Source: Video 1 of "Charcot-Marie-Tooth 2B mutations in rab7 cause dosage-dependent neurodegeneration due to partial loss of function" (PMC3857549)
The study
The authors express Venus-tagged versions of the small GTPase Rab7, a regulator of endosome maturation, in Drosophila: wild type, Q67L (GTP-locked, 'constitutively active'), T22N (GDP-locked) and variants found in the neuropathy Charcot-Marie-Tooth 2B. They compare where the proteins go and what they do in sensory and motor neurons.

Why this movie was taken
It belongs to a live imaging series comparing the variants in photoreceptor neurons, in the eye and at the axon terminals. This one shows the eye, with Venus-Rab7-Q67L (green) and the lysosomal marker spinster, spin-RFP (red); overlap looks yellow. Intact pupal eye-brain complexes (20-30% of pupal development) were dissected, embedded in agarose and scanned in 3D on a confocal microscope. Single panel. The methods give 30 s between time points and 0.096 µm pixels in the original scans; no clock or scale bar is seen in the two frames supplied, and playback timing is not stated. A white arrow is overlaid in the first frame; the caption does not explain it.

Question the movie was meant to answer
What do compartments carrying Rab7-Q67L look like in the eye, and how do their two marker signals behave over time?

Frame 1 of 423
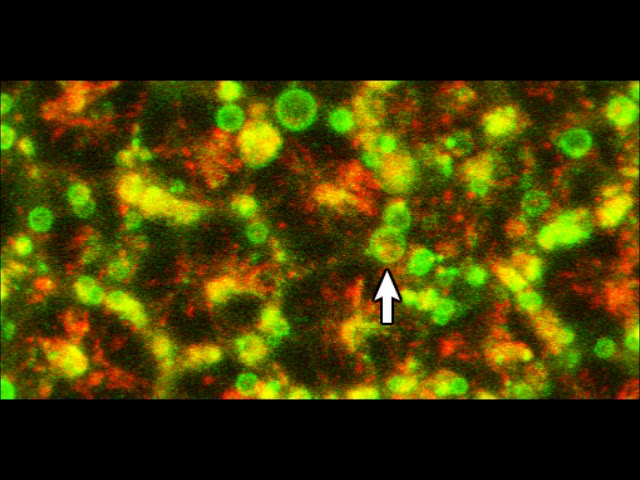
Photoreceptor neurons in the developing pupal eye sort membrane proteins taken in from their surface through endosomes, which mature and fuse with lysosomes for degradation. In other work, Rab7 drives the late steps: bound to GTP, it sits on late endosomal membranes and recruits tethering and motor-adaptor proteins; after GTP hydrolysis it can be extracted back to the cytosol. The Q67L variant hydrolyses GTP poorly, so it should linger on membranes. Spinster, a multispanning protein of late endosomes and lysosomes, reports lysosomal identity, and the movie asks how the two signals share compartments over time.

The cells already hold many conspicuous round compartments at different apparent stages. Some carry Venus-Rab7-Q67L as a rim around a dim lumen, with little spin-RFP, as expected for Rab7 on the limiting membrane of a late endosome. Others hold both markers throughout, probably endolysosomes, while irregular spin-RFP patches with little Rab7 are probably lysosomal membrane lacking the variant. The arrowed compartment combines these patterns, with a Rab7 rim enclosing spin-RFP, and it abuts a smaller Rab7-rimmed neighbour. They may be docked, but one frame cannot separate docking from chance contact, or show whether the enclosed spin-RFP lies in the lumen or on overlapping membrane.

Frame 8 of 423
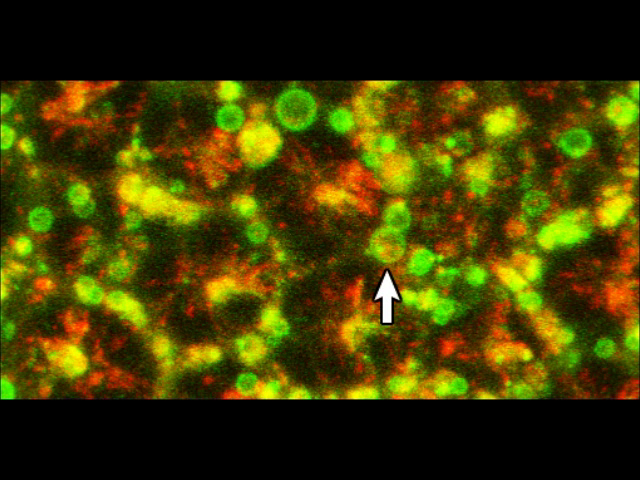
The endosomes and lysosomes show no change: every Rab7-Q67L rim, mixed compartment and spin-RFP patch keeps its place, size and marker balance, and the arrowed compartment still touches its smaller neighbour. Even the fine grain of the signal looks the same, so the movie is probably holding a single scan here, perhaps to introduce the arrow, and little or no biological time may have passed.

The stillness therefore cannot be read as stable Rab7-Q67L on the membrane, nor as evidence that the arrowed pair is tethered. Separating docking from chance contact needs later scans, in which a docked pair should stay together or move as one, and a fusing pair should merge its membranes and mix its markers.

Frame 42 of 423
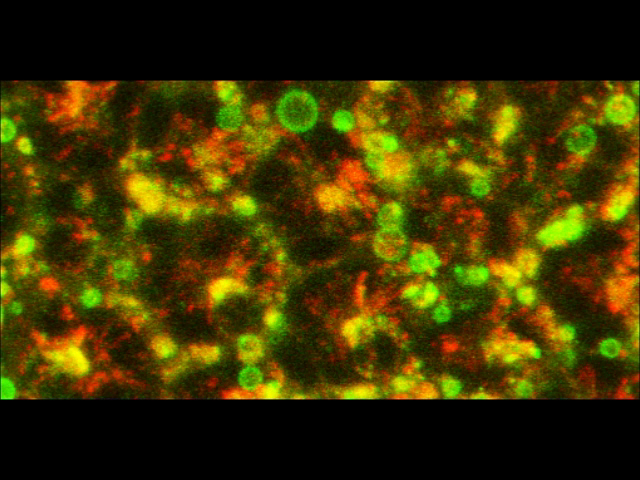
The endosomes and lysosomes are now moving, so real scans have begun. The pair marked earlier stays in contact while the smaller compartment swings around the larger, and each keeps its own Rab7-Q67L rim. Staying together through this shift favours docking over chance contact, although crowding could also hold them side by side. They have not fused, and the larger one still encloses grainy spin-RFP.

A Rab7-rimmed compartment elsewhere draws out into a short point, then rounds up again. This may be a brief membrane tubule, or a small vesicle touching it and leaving. The largest Rab7 ring keeps its size and gains little spin-RFP, so it shows no visible maturation toward a lysosome.

A large compartment carrying both markers fades late, as does a Rab7-rimmed one nearby. Both signals dim together and another ring fades and returns, so these compartments are probably leaving the focal plane rather than being consumed or losing Rab7.

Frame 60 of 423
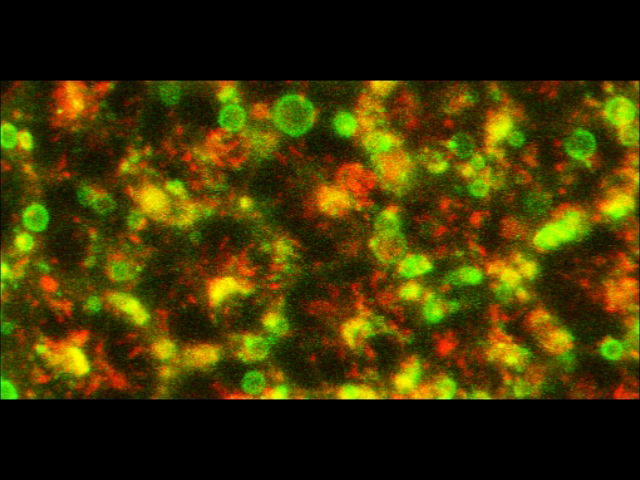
The endosomes keep exchanging and remodelling membrane while Rab7-Q67L stays on them. Near the arrowed pair, a Rab7-rich compartment carries a small bud that shifts around its edge. A Rab7-positive dot then lies just off the surface and is gone by the last scan, leaving the parent smoother. This is probably a vesicle pinching off, though a small endosome that had only been docked there would look the same.

Below it, the Rab7-rich half of a two-part cluster disappears as the adjoining round compartment brightens and enlarges. The two may have fused, but movement through the focal plane could produce the same change. The round compartment later extends a short Rab7-bearing protrusion.

The arrowed pair overlap until their boundary blurs, yet two lobes with unequal spin-RFP reappear, so full fusion has not occurred and docking looks more likely. A spin-RFP thread shortens and vanishes, probably a lysosomal tubule retracting or leaving focus. The largest Rab7 ring still has a lumen nearly free of spin-RFP.

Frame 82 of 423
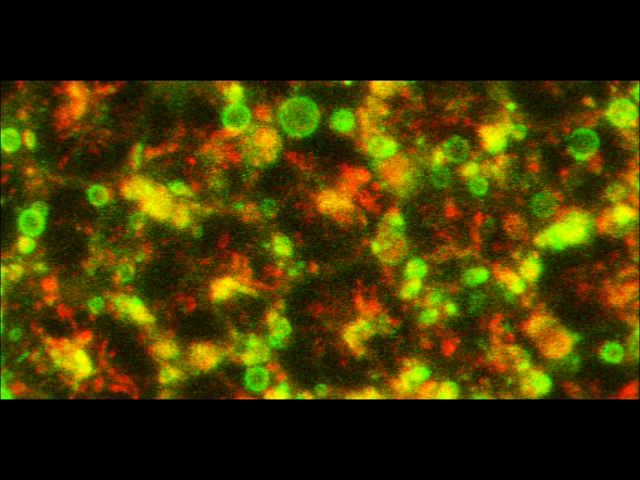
Late endosomes keep meeting small vesicles and lysosomes without visibly taking on lysosomal identity. On one large Rab7-Q67L ring, the small bud at the lower edge gives way to a Rab7-rich patch that shifts along the rim. Spin-RFP bodies lie against the same ring, yet its lumen stays dark. This fits repeated docking or brief membrane exchange, although a mobile domain within the rim could look similar.

The arrowed pair draws into a pear shape, then separates again into a Rab7-rich lobe and a lobe richer in spin-RFP. Prolonged contact with so little marker mixing argues against completed fusion. The Rab7-rich cluster beneath breaks into smaller bodies, through fission or simply dispersal of docked vesicles.

Elsewhere, a small Rab7-rimmed compartment appears against a larger ring and stays beside it. Another ring sharpens, fades and partly returns in place, probably crossing the focal plane rather than cycling Rab7 on and off its membrane.

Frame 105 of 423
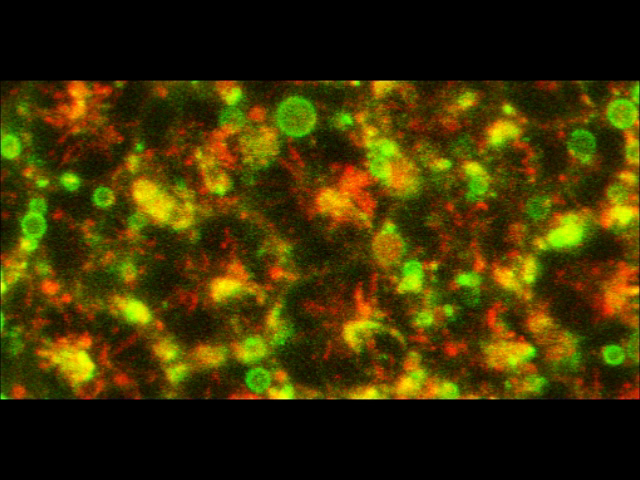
The arrowed pair now looks more like compartments merging than merely docked. The smaller, Rab7-rich lobe shrinks stepwise to a bright cap, while the larger one rounds up around a more even spin-RFP interior and its Rab7-Q67L rim begins to dim. Gradual absorption of the small endosome's membrane is plausible and would weaken my earlier view that the contact led nowhere. However, absorption alone should add Rab7 rather than remove it, no pore or clear growth of the larger compartment is visible, and the lobe may be sliding out of focus.

Beside the cell edge on the left, a small Rab7 ring draws out a point. A separate Rab7-positive body then appears next to it and moves away, suggesting fission or a passing vesicle that briefly touched it. Elsewhere, a patch carrying both markers extends a thin arc around a dark round space, probably a tubule or membrane sheet curving past a large organelle.

The largest Rab7 ring keeps its rim at full strength. Its lumen holds slightly more spin-RFP than early in the movie, still too little to call lysosomal conversion.

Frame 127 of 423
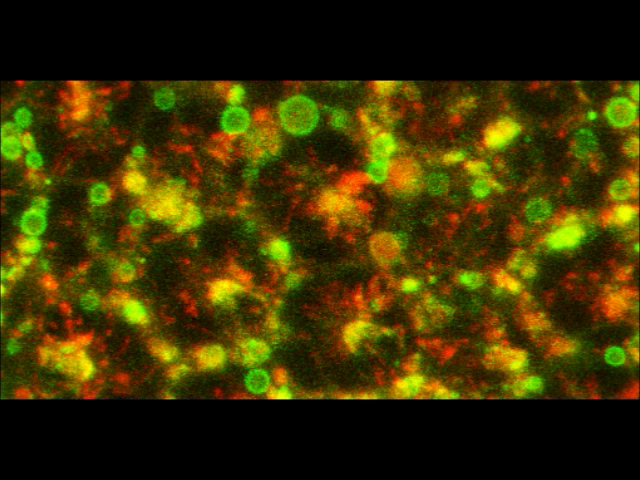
The first arrowed compartment is losing its Rab7-Q67L rim while its interior becomes modestly richer in spin-RFP, the first visible shift toward lysosomal identity, even though fusion with its partner is no better supported. The partner's Rab7 cap shrinks away from the upper edge, but a faint Rab7-rich lobe then appears on the right side, and the spin-RFP-filled body does not grow. The small endosome has probably rolled around its partner and partly out of focus, so my suggestion of gradual absorption loses support, although a second endosome could have arrived. A focal shift could blur the rim, but the rising spin-RFP suggests real exchange of markers.

Beneath it, a Rab7-rimmed endosome pivots around a compact body carrying both markers, overlaps it, and is gone in the last scan. The body left behind does not enlarge, so departure or loss of focus is at least as likely as fusion; this pivoting suggests tethering that leaves both partners mobile.

Elsewhere, several Rab7 rings sharpen or fade whole, most simply by crossing the focal plane, and more Rab7-positive compartments gather at the left edge. The largest ring keeps its rim, but spin-RFP in its lumen has reached about twice its early level.

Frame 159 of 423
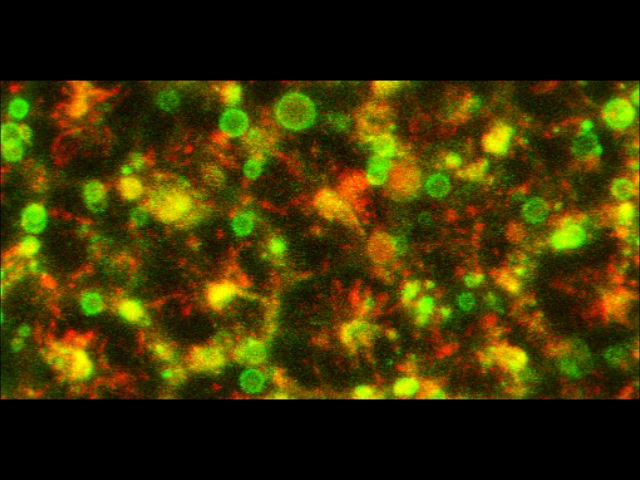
Late endosomes keep gathering and exchanging contacts, and the best fusion candidate now lies at the left edge. A Rab7-Q67L ring and the smaller Rab7-positive body on top of it overlap, then become a single oval without a visible boundary. Endosome-endosome fusion is plausible, but the dark lumen is lost too, so the pair may be stacked or cut near the membrane surface.

Below the arrowed compartment, Rab7-rich bodies crowd around the compact mixed body, replacing a diffuse patch, and remain distinct, as in a docked cluster. Beside them, a spin-RFP thread reaches a two-lobed Rab7 body and then breaks into spots or leaves focus. The Rab7 body ends smaller and closer to mixed, so this lysosomal tubule may have exchanged membrane with it, though overlap would look similar.

The arrowed compartment itself stays spin-RFP-rich with no distinct Rab7 rim, while an intermittent Rab7 lobe at its side again favours a mobile partner over absorption. The largest ring is changing differently: it still carries a bright Rab7 rim as the spin-RFP in its lumen creeps upward, which looks like slow lysosomal delivery before Rab7 is lost.

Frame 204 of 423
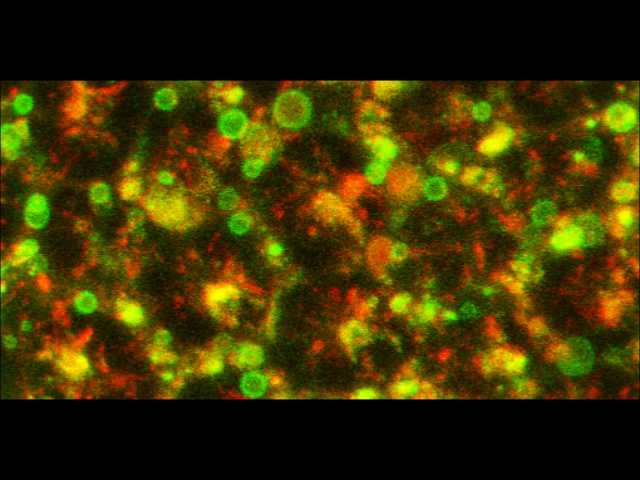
The largest Rab7-Q67L ring, now marked by a second arrow, is gaining lysosomal character while the endosomes around it dock without clear fusion. Its lumen is steadily richer in spin-RFP, now more than twice the early level, while its Rab7 rim dims only slightly and its outline narrows a little. Slow lysosomal delivery that precedes Rab7 loss would fit a GTP-locked protein. A steady rise over many scans, with the rim still in focus, makes spin-RFP lying above or below an unlikely explanation.

Beside the first arrowed compartment, the intermittent lobe brightens, then resolves as a small endosome with its own Rab7 rim, strengthening docking over absorption. Beneath it, a bright Rab7 body briefly bridges to a dim ring, then separates, so contact ends without merger.

The left-edge oval again shows two parts, so my earlier fusion candidate was probably overlap. In the lower right, a faint Rab7 compartment becomes a clearer, larger disc as its smaller neighbour fades; the neighbour flickers back mid-interval, so movement through the focal plane is likelier than fusion.

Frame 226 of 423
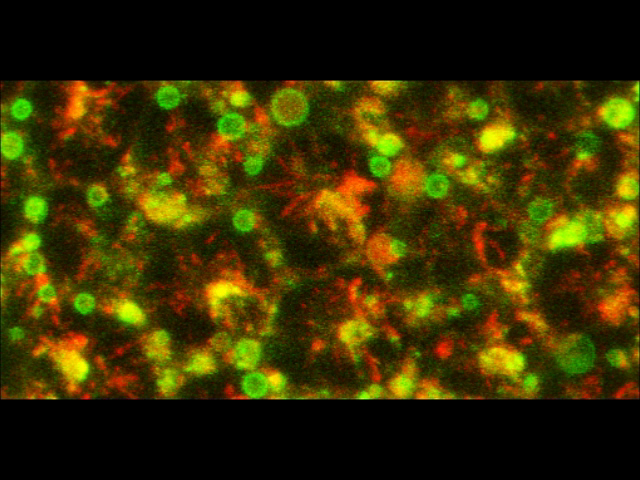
Lysosomal tubules, present as shorter threads since the early scans, now spread more extensively. From a spin-RFP-rich cluster near the centre, thin threads radiate outward, clearest late in the interval, and to its right a short spin-RFP rod lengthens and ends as a bent pair of strands. The threads carry little Rab7-Q67L. Motor pulling along microtubules probably shapes them, although tubules tilting into focus would also seem to grow.

The first arrowed compartment starts as a teardrop with a tapering spin-RFP tail and a Rab7 dot near its tip, then rounds up, suggesting a tubule that retracts or leaves focus. Its small partner loses its clear rim and becomes a Rab7 cap, but stays distinct, so docking persists without completed fusion.

The largest Rab7 ring still has spin-RFP in its lumen, which makes the earlier gain less likely to be passing overlap, and its Rab7 rim remains. The left-edge oval rounds into one ring; after its earlier reversal, this could be fusion or one partner leaving focus.

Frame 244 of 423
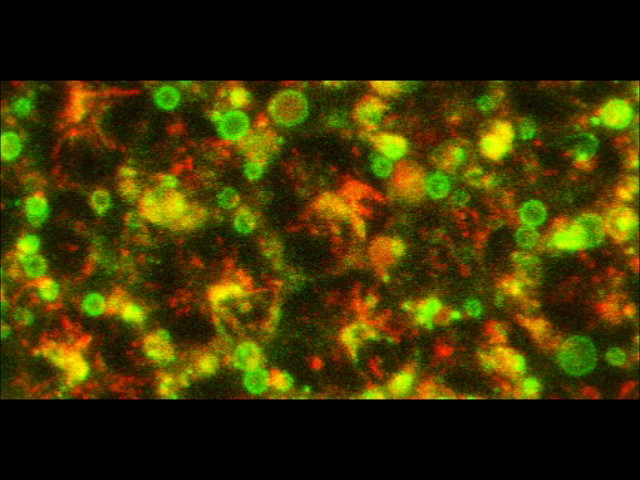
Lysosomal tubules are proving short-lived, while the round Rab7-Q67L endosomes keep their form. The threads spreading from the central spin-RFP cluster mostly disappear early, and the bent strands to its right shorten and give way to separate spots. Retraction or fission probably contributes, although tubules tilting out of focus would look similar. At the upper left, another spin-RFP patch sends out a long, thin process and a curved one late in the interval, so tubulation continues elsewhere.

The first arrowed compartment keeps its Rab7 partner and the small dot beneath it. The partner looks more mixed in the last scan, which might be limited membrane exchange or overlap, but the boundary remains and fusion is still unproven. Above them, a larger spin-RFP-rich body stays against a Rab7 ring without either changing identity, again showing that contact alone does not mix the markers.

The second arrowed ring's lumen keeps gaining spin-RFP while most of its Rab7 rim remains, supporting an endolysosome that has so far shed only a little Rab7-Q67L.

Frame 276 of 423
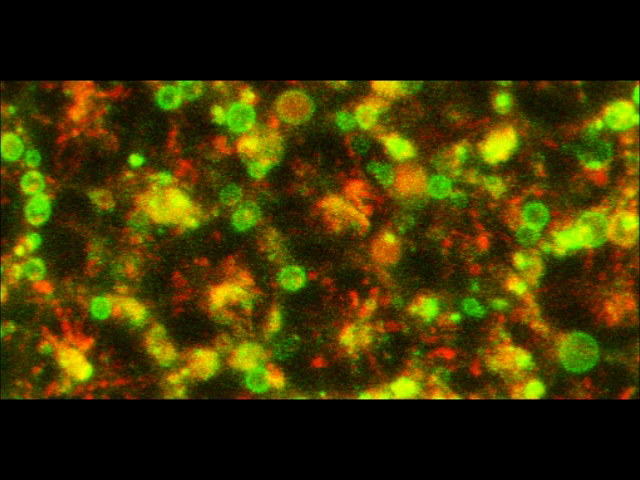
The second arrowed compartment is converting faster: spin-RFP in its lumen rises markedly and its Rab7-Q67L rim thins, although it is still visible at the end. The Rab7 ring touching the larger spin-RFP-rich body does not dim, so general bleaching does not explain this. Lysosomal content and remaining Rab7 coexist for now.

The lysosomal tubules are regrowing from the same clusters, so extension and withdrawal look repeated. The central spin-RFP cluster sends out radiating threads mid-interval, then ends compact with almost none, while the lower-left cluster finishes with short, finger-like processes. Motor pulling followed by retraction or breakage would explain this, although focal movement remains possible.

The first arrowed compartment's Rab7 partner shifts from its side to its top and shrinks to a small spot carrying both markers, apparently within its outline. Membrane transfer or fusion is again plausible, but the large body does not clearly enlarge, and earlier lobes reappeared after such overlap. The dot beneath it is lost. Nearby, a small round Rab7 endosome becomes pointed and irregular, and Rab7 endosomes line up in contact at the left edge without merging.

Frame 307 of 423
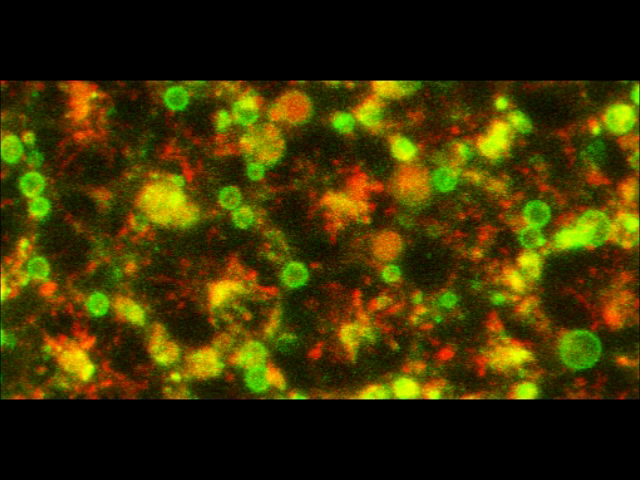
The second arrowed compartment passes its main turning point: spin-RFP fills it almost evenly, while its Rab7-Q67L rim fades to roughly half its early brightness and is no longer continuous. Neighbouring Rab7 rings keep theirs, and spin-RFP rises as Rab7 falls, so bleaching or a simple focal shift is unlikely. Rab7 is probably leaving a maturing lysosome, though the route out is not visible.

The first arrowed compartment ends as an almost uniform sphere, after its inner spot carrying both markers slides to its upper right edge, persists there, then vanishes abruptly. As it does, a small Rab7 endosome that had lain farther below turns up just beneath the sphere and settles there as a clear ring. Absorption of the spot is possible, but it may have left focus or even re-emerged as that ring, so I would not call this fusion.

Near the top, a mixed body tapering to a Rab7-rich tip ends rounded, with a small Rab7 ring beside it. Spin-RFP tubules, including a thick rod from the lower central cluster, lengthen mid-interval and are gone by the end, supporting repeated extension and withdrawal, though focal shifts could contribute.

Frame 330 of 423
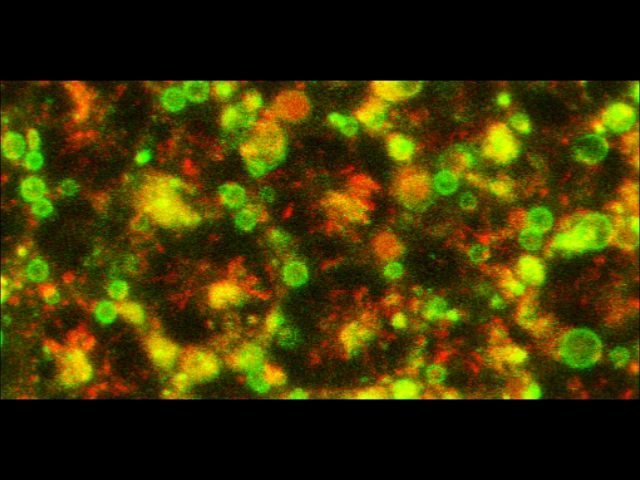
The second arrowed compartment, now almost wholly spin-RFP-rich, gives a clear fusion candidate. A small vesicle filled with both markers sits against its lower left edge, overlaps it, and is replaced by a spin-RFP shoulder on a pear-shaped outline. Fusion would deliver lysosomal membrane this way, but most of the spin-RFP had already arrived, and the vesicle may have slid over or under.

Nearby, a large endolysosome near the top carries both markers. The small Rab7-Q67L ring touching its lower edge closes in, overlaps it and loses its own outline, leaving a Rab7-rich lower end, which raises the same two possibilities, since earlier overlaps reversed. Toward the right, an elongated Rab7-rich body and its adjoining ring come to share a nearly continuous outline. Two stacked rings nearby keep separate rims, as in stable docking. Near the top, a round Rab7 endosome becomes two-lobed late on, through fission or an arriving neighbour.

Several new Rab7 rings sharpen gradually, probably entering focus rather than forming. The first arrowed sphere stays rich in spin-RFP beside its Rab7 ring without mixing. Threads from the central lower cluster lengthen mid-interval, then shorten, repeating the earlier tubule cycle.

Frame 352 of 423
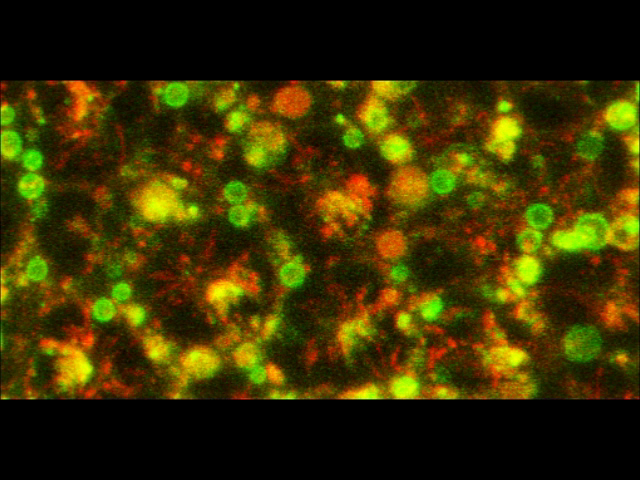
The second arrowed compartment is now a sharply outlined, spin-RFP-filled disc with scarcely any Rab7-Q67L rim, so it has exchanged late-endosomal for lysosomal appearance while nearby Rab7 rings stay bright. A tapering spin-RFP shoulder remains where the small vesicle joined, then rounds up.

Other endosomes separate again more readily than they fuse. The large endolysosome near the top weakens as a fusion candidate: its small Rab7 partner first reappears as a distinct ring at the lower edge, then becomes a bright spot carrying both markers at the lower left while the large body dims. Partial mixing is possible, but an overlapping, moving partner explains this too. The merging pair at the right also regains a clear ring beside its bright lobe, so overlap is likelier there.

Near the top, a two-lobed Rab7 body parts into a ring and a small dot, through fission or undocking. In the stacked pair at the right, the lower ring gains spin-RFP in its lumen early and keeps it, possibly lysosomal delivery, while its neighbour stays Rab7-rich. Two large rings at the right dim into diffuse discs, probably leaving focus rather than losing Rab7. Fine spin-RFP threads spread again from the lower clusters.

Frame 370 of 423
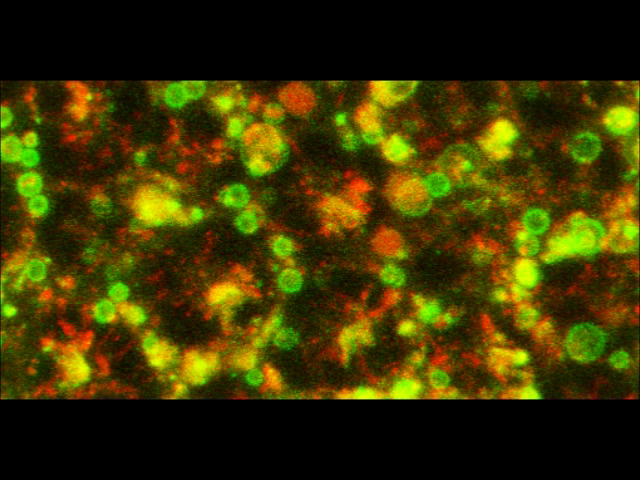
The large Rab7-Q67L endosomes keep their Rab7 when they leave the focal plane and return: both large discs at the right sharpen again into rings, so their earlier dimming was not Rab7 release. The second arrowed compartment differs, staying clearly outlined and rich in spin-RFP with almost no Rab7, which supports real loss there. At its lower left a small Rab7-rimmed ring with mixed contents emerges, close to where a vesicle had seemed to fuse, so that merger may have been incomplete or only overlap.

The large endolysosome near the top regains a clear Rab7 rim around mixed contents, and its bright spot now appears enclosed at the lower edge. Absorption of the spot is possible, but it could still lie above or below. Likewise, the large spin-RFP-rich body above the first arrowed sphere acquires a Rab7-positive arc along its lower edge, either its own rim entering focus or an endosome sliding across it.

In the stacked pair at the right, the lower ring loses its spin-RFP centre, then shows a patchy mixed one, so my suggestion of lysosomal delivery weakens. Beside it, the Rab7-rich lobe draws into a tapering wedge against its ring. The radiating spin-RFP threads mostly fade, while a thick, bent tubule appears below the arrowed sphere.

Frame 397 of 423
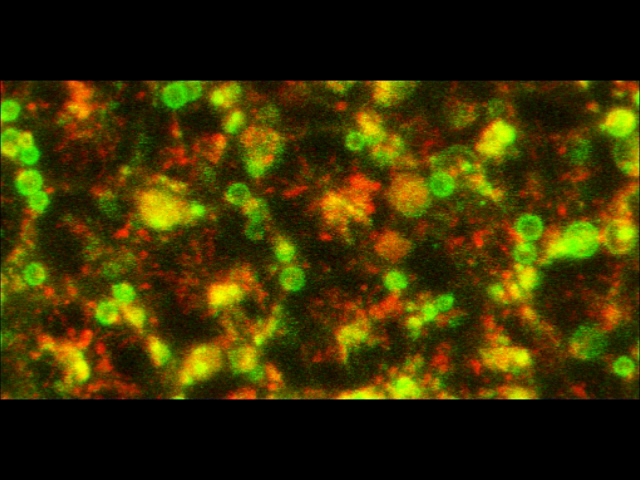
The second arrowed compartment fades out of view: its spin-RFP drops over several scans after its Rab7-Q67L rim had already gone, and no fragments are left behind. It is most simply leaving the focal plane, so its later fate cannot be followed.

Elsewhere the endosomes again part without completing fusion. My suggestion that the large endolysosome near the top absorbed its bright spot weakens, because a distinct Rab7 ring with little spin-RFP emerges early at its lower edge, then settles back as a Rab7-rich cap. Such repeated reappearance fits a docked, mobile partner.

Beneath the first arrowed sphere, the Rab7 endosome briefly shows two lobes, then one brighter body no larger than before; fusion or overlap could explain this. The sphere itself becomes angular and dimmer, through deformation or a shift in focus. To its left, a small Rab7 ring meets a mixed patch, narrows and ends as a faint, beaded chain, perhaps through fragmentation or partial fusion, although loss of focus is also possible.

Fine spin-RFP threads reappear around the central cluster mid-interval, and short rods end detached from it. Tubules may have broken off as lysosomal carriers, but thin connections could lie out of plane.

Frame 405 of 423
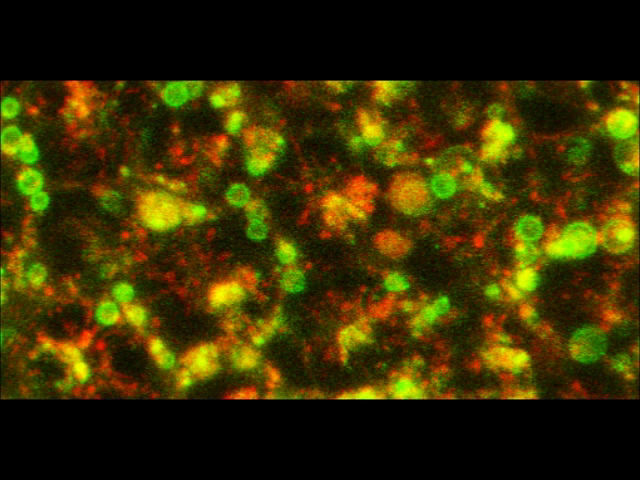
The compartments change in one abrupt step between still periods, so this interval probably adds just one new scan and cannot show the order of events within it. The first arrowed sphere rounds into a smooth oval, so its angular shape was transient. The Rab7-Q67L endosome beneath it grows a pointed side lobe, either a starting tubule or a newly docked vesicle.

On the right, the wedge-shaped body loses its tapering tip and becomes a blunt, bright lobe still joined to its ring, as expected if a pulled membrane recoiled. Near the top, a small Rab7 ring disappears as the adjoining mixed body becomes Rab7-rich at its lower end. Fusion would do this, but earlier overlaps came apart again.

Beside the central spin-RFP cluster, the detached rod is replaced by a spot and a differently angled rod, so these probable carriers move or remodel within one step. At the lower right, a Rab7 disc sharpens as its small neighbour fades to specks, most simply a focal shift.

